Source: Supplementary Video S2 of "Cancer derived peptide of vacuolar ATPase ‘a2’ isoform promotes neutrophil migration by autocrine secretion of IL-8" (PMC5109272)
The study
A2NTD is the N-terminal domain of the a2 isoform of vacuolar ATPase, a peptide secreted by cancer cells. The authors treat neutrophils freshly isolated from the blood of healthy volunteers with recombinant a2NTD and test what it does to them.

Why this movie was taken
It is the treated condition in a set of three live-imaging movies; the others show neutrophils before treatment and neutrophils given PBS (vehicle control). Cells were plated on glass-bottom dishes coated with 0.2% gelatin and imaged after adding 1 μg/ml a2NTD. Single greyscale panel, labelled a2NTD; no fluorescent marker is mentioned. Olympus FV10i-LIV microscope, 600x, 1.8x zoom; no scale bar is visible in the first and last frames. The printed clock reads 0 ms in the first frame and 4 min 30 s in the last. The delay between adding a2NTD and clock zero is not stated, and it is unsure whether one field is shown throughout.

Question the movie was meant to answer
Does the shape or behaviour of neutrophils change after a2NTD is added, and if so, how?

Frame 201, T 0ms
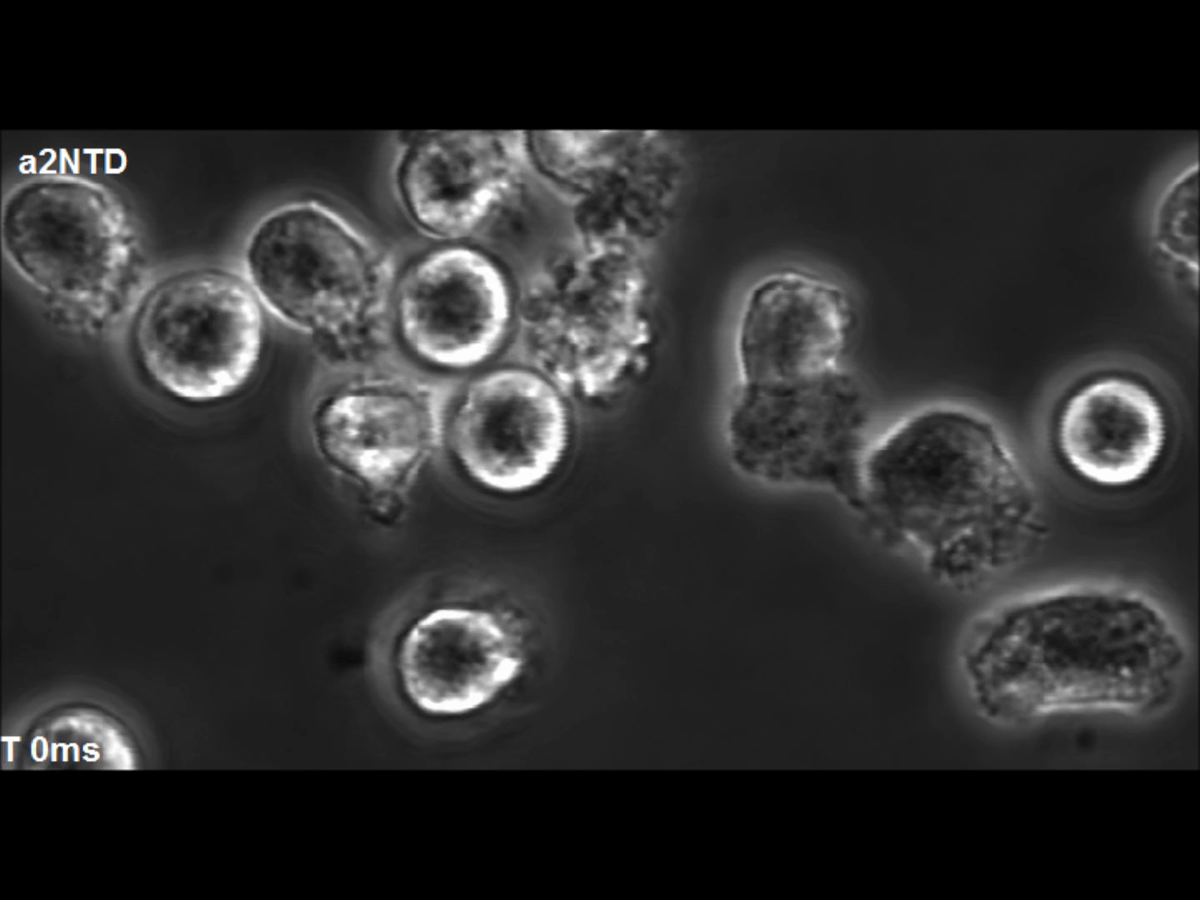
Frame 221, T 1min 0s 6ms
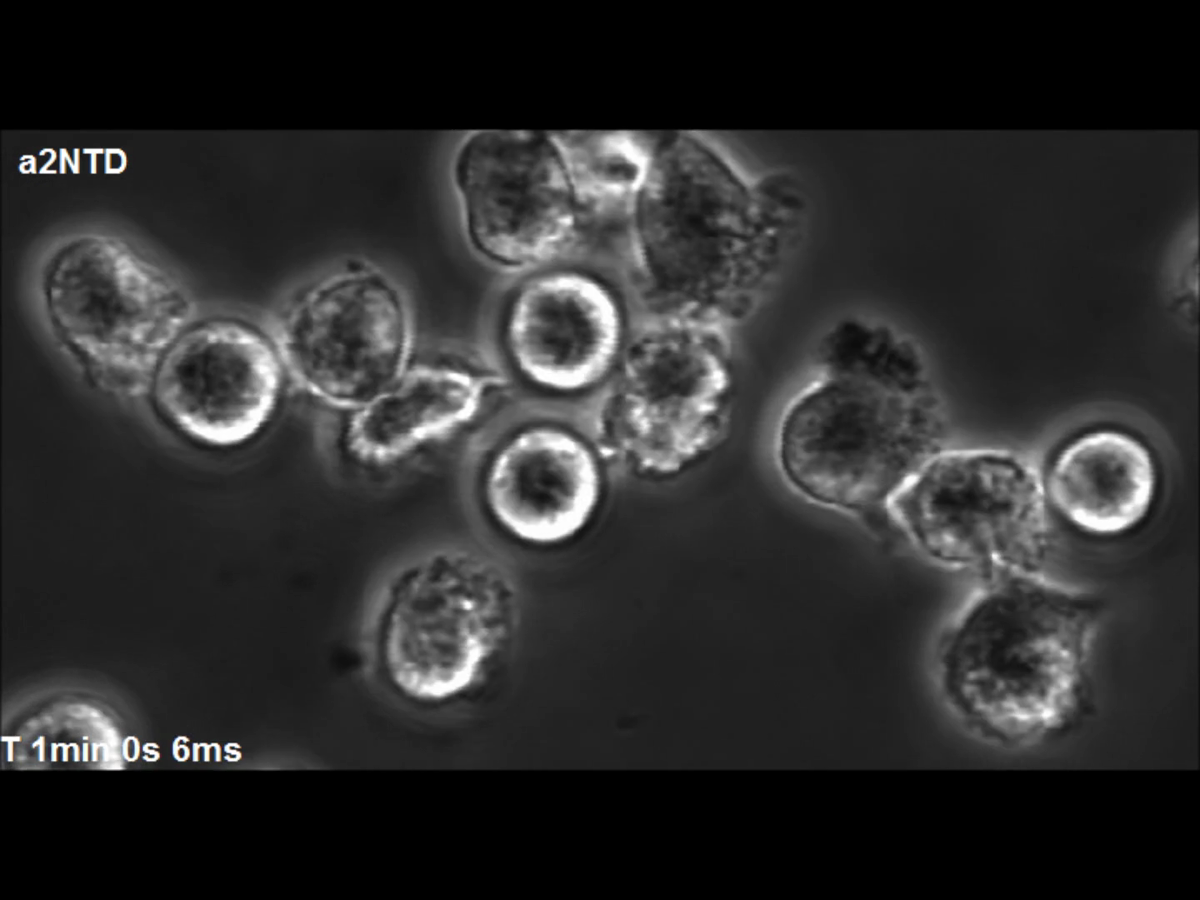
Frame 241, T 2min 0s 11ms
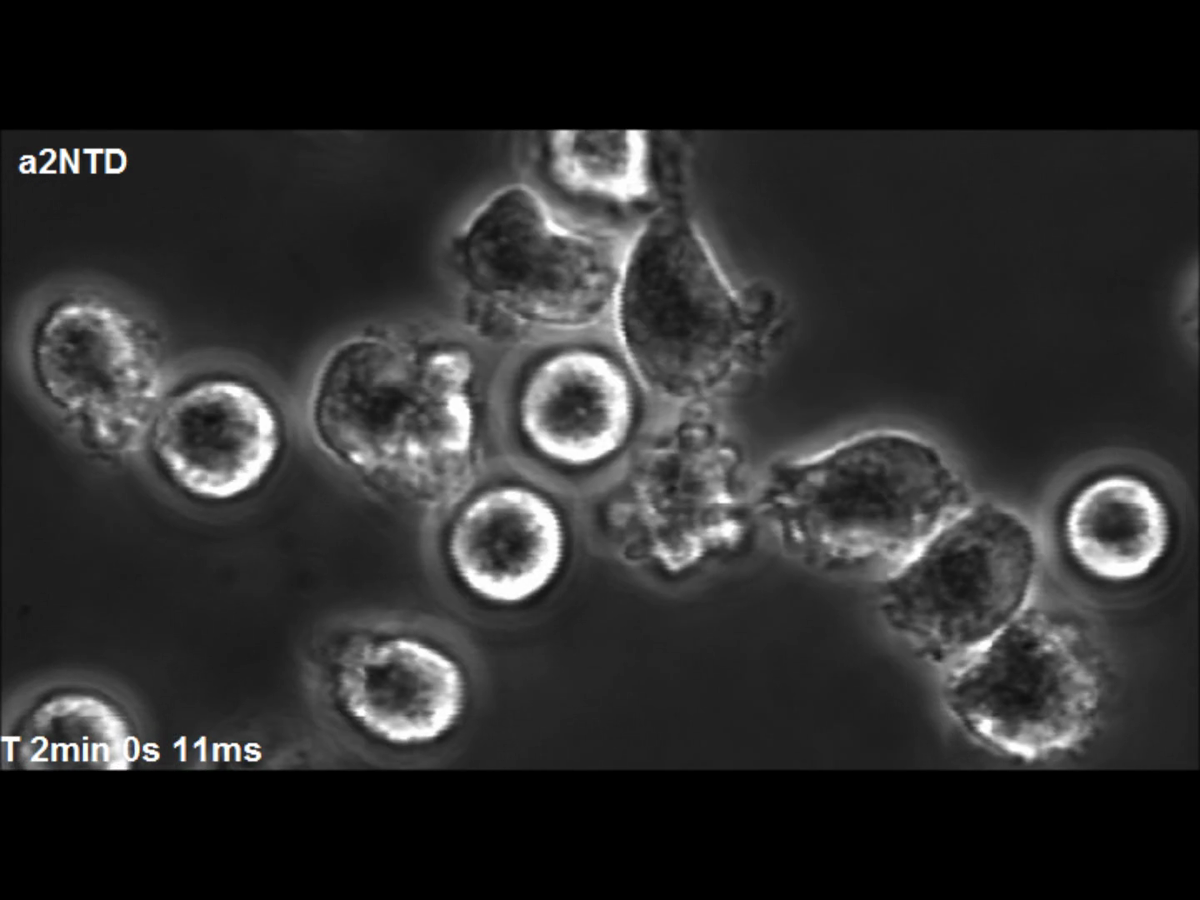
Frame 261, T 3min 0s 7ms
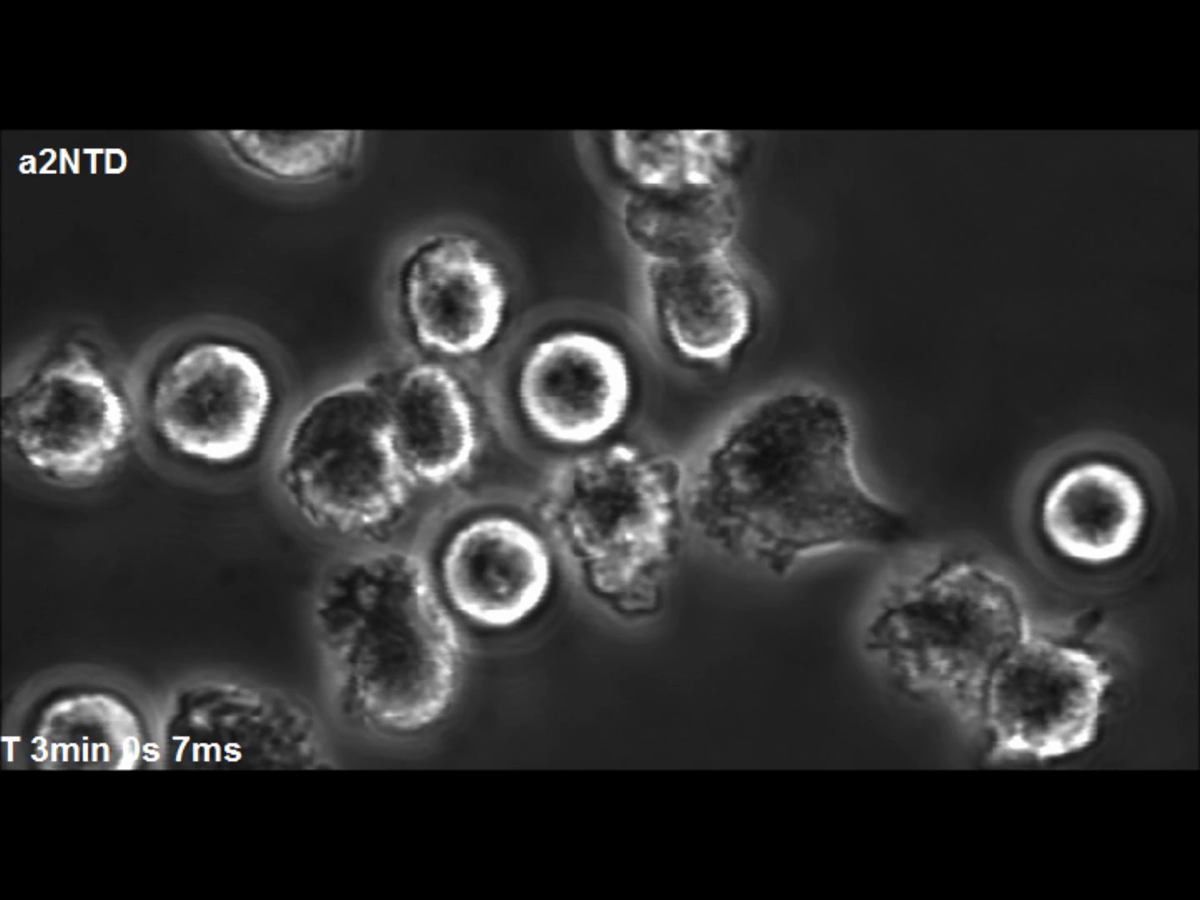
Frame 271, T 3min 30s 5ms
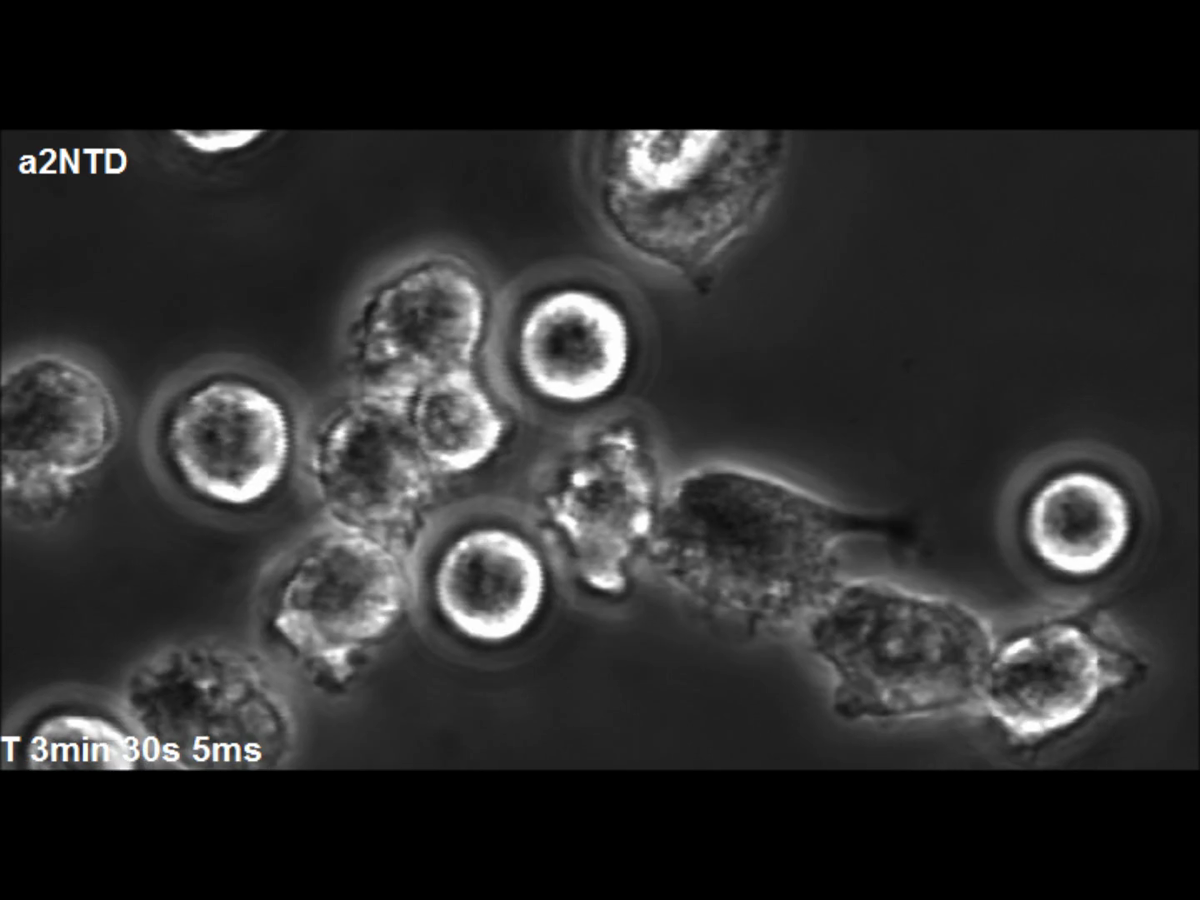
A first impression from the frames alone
One neutrophil becomes an unusually small, bright round body while overlapping a larger ruffled neighbour. Seen: this cell is a blunt triangular cell at clock 0, a pointed spindle at 1 min, overlaps the flattened neighbour at 2 min, and from 2 min 30 s appears mostly as a small bright body still against that neighbour. By 4 min 30 s its visible part is clearly narrower than nearby round cells, by eye about two thirds of their diameter. The decrease is not steady, since it looks like a larger oval at 3 min. Inference: it could be partly hidden beneath its neighbour, be losing volume, be shedding or pinching into a cell fragment, or be in early uptake by the neighbour. Known: phagocytes can take up dying neutrophils, and motile neutrophils can leave fragments. The notes reject engulfment at 2 min but do not explain the later small size.

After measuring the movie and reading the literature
A small neutrophil partly hidden by a neighbour
In the last two minutes of the movie one active neutrophil shows up as a small bright ball pressed against a spread neighbour, but its outline was small from the start and grew again midway, so it is most simply a contracted cell that may be partly covered.

Neutrophils given a2NTD attach to gelatin, flatten, ruffle and crawl against one another. In the third recording of Video S2 one cell in a crowded cluster changes from a blunt wedge to a spindle, slides against a flattened neighbour, and is last seen as a small bright body. The first reader asked whether it was hidden, shrinking, shedding a piece or being eaten.

The deciding tests cannot be run: there is no z-stack, nuclear or membrane marker, volume measurement or later image. What follows about cause is inference from one cell.

Seen: the recording is ten images 30 s apart. The cell measures 88, 89, 101, 94, 82, 86, 102, 87, 78 and 74 px in equivalent diameter; an isolated round cell in the last image measures 105 px, so the final ratio is 0.70. The final value is stable to the choice of seed, but the 180 s value ranges from 87 to 102. Steps between images are 5-34 px, under one cell width, so it is probably the same cell. Round cells in untreated and PBS movies gave no outline below about 93 px in 76, but nothing spreads there in the frames viewed.

Three facts point to an ordinary cause. The cell's outline was already small at clock zero. Its size rises and falls. Its rim is bright on the free side and dim against its neighbours, so the outline measures what is visible; isolated cells show a weaker version of this asymmetry, so part is optical. Three other bright bodies joined to dark flat parts were measured at 80-96 px; two of three are seen as one large flat cell in the next image, and the third is lost at the border. A small bright body can thus be only the thick part of a whole cell.

Against this: none of the three is as small as 74 px, the target shrinks over its last three images, it is smallest when the movie ends, and no flat part of its own can be identified.

I conclude that a contracted, possibly small, neutrophil is probably partly covered (about 60%); a cell small all along is next (18%). Volume loss, fragmentation and uptake are less likely but not excluded. No cup, debris or separated piece is seen, and measured volume loss on activation is 5-8%. Fig. 1b prints this final time point, small body included, without comment, and a second small bright body beside a spread cell. Rapid spreading and rounding on loss of adhesion in other cells are established, so little is new.

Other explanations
(a) A small cell all along (small neutrophil, or one of the 1-3% non-neutrophils), 18% as the sole explanation: for, area below round cells at every time although not round; against, its outline still falls below its own starting size. (b) True volume loss or early death, 8%: for, last three sizes fall 87, 78, 74 px; against, larger at 180 s, no blebbing or debris seen, and published loss on activation is 5-8%, whereas an unobscured 74 px sphere would hold about a third of a round cell's volume (inference). (c) Fragment or pinched-off body, 7%: no separation or partner piece seen, but 30 s sampling could miss it. (d) Uptake by the neighbour, 5%: no cup seen and the free rim stays bright and convex; the lower neighbour measures 96, 122, 104 px at 210, 240, 270 s (loose outlines), no steady gain. (e) Cell swap between images, 2%: steps are under one cell width. (b)-(d) are not excluded.

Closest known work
Nearest: PMC11219036 (opened): primary human neutrophils given chemoattractant lose 5-8% volume on spreading, then swell to about 15% above rest, with motility-linked fluctuations. Same: activated human neutrophils changing shape. Differs: volume was measured, and no small bodies against neighbours appear in the passages read. PMC5575107 (opened): neutrophil spreading is complete within about 100 s; same time scale, opposite direction. PMC10165398 (opened): HeLa cells round up with falling cross-section on partial loss of adhesion; same geometry, other cell, slower. PMC1716176 (opened): neutrophils contain engulfed neutrophil remains in inflamed mouse lung; not shown here. Abstract only: PMC5302790, PMC7806483, PMC13419584. Left as new: nothing established; one undescribed cell whose final small size has no tested cause.

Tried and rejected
Duplicate or spliced frames: one recording of ten images. Global size or focus change: isolated round cells go only from about 112 to 105 px. Uniqueness: weakened, since 3 other bright bodies on flat parts measure 80-96 px, though none reaches 74. Engulfment at 120 s: a whole bright body is visible again at 150 s. Misplaced contours (first two lines of) are discarded; the frame 131 body of a check was overdrawn and is replaced by a check. The upper neighbour's outline drop from about 16,000 to 7,800 px2 uses a loose contour and is only illustrative.

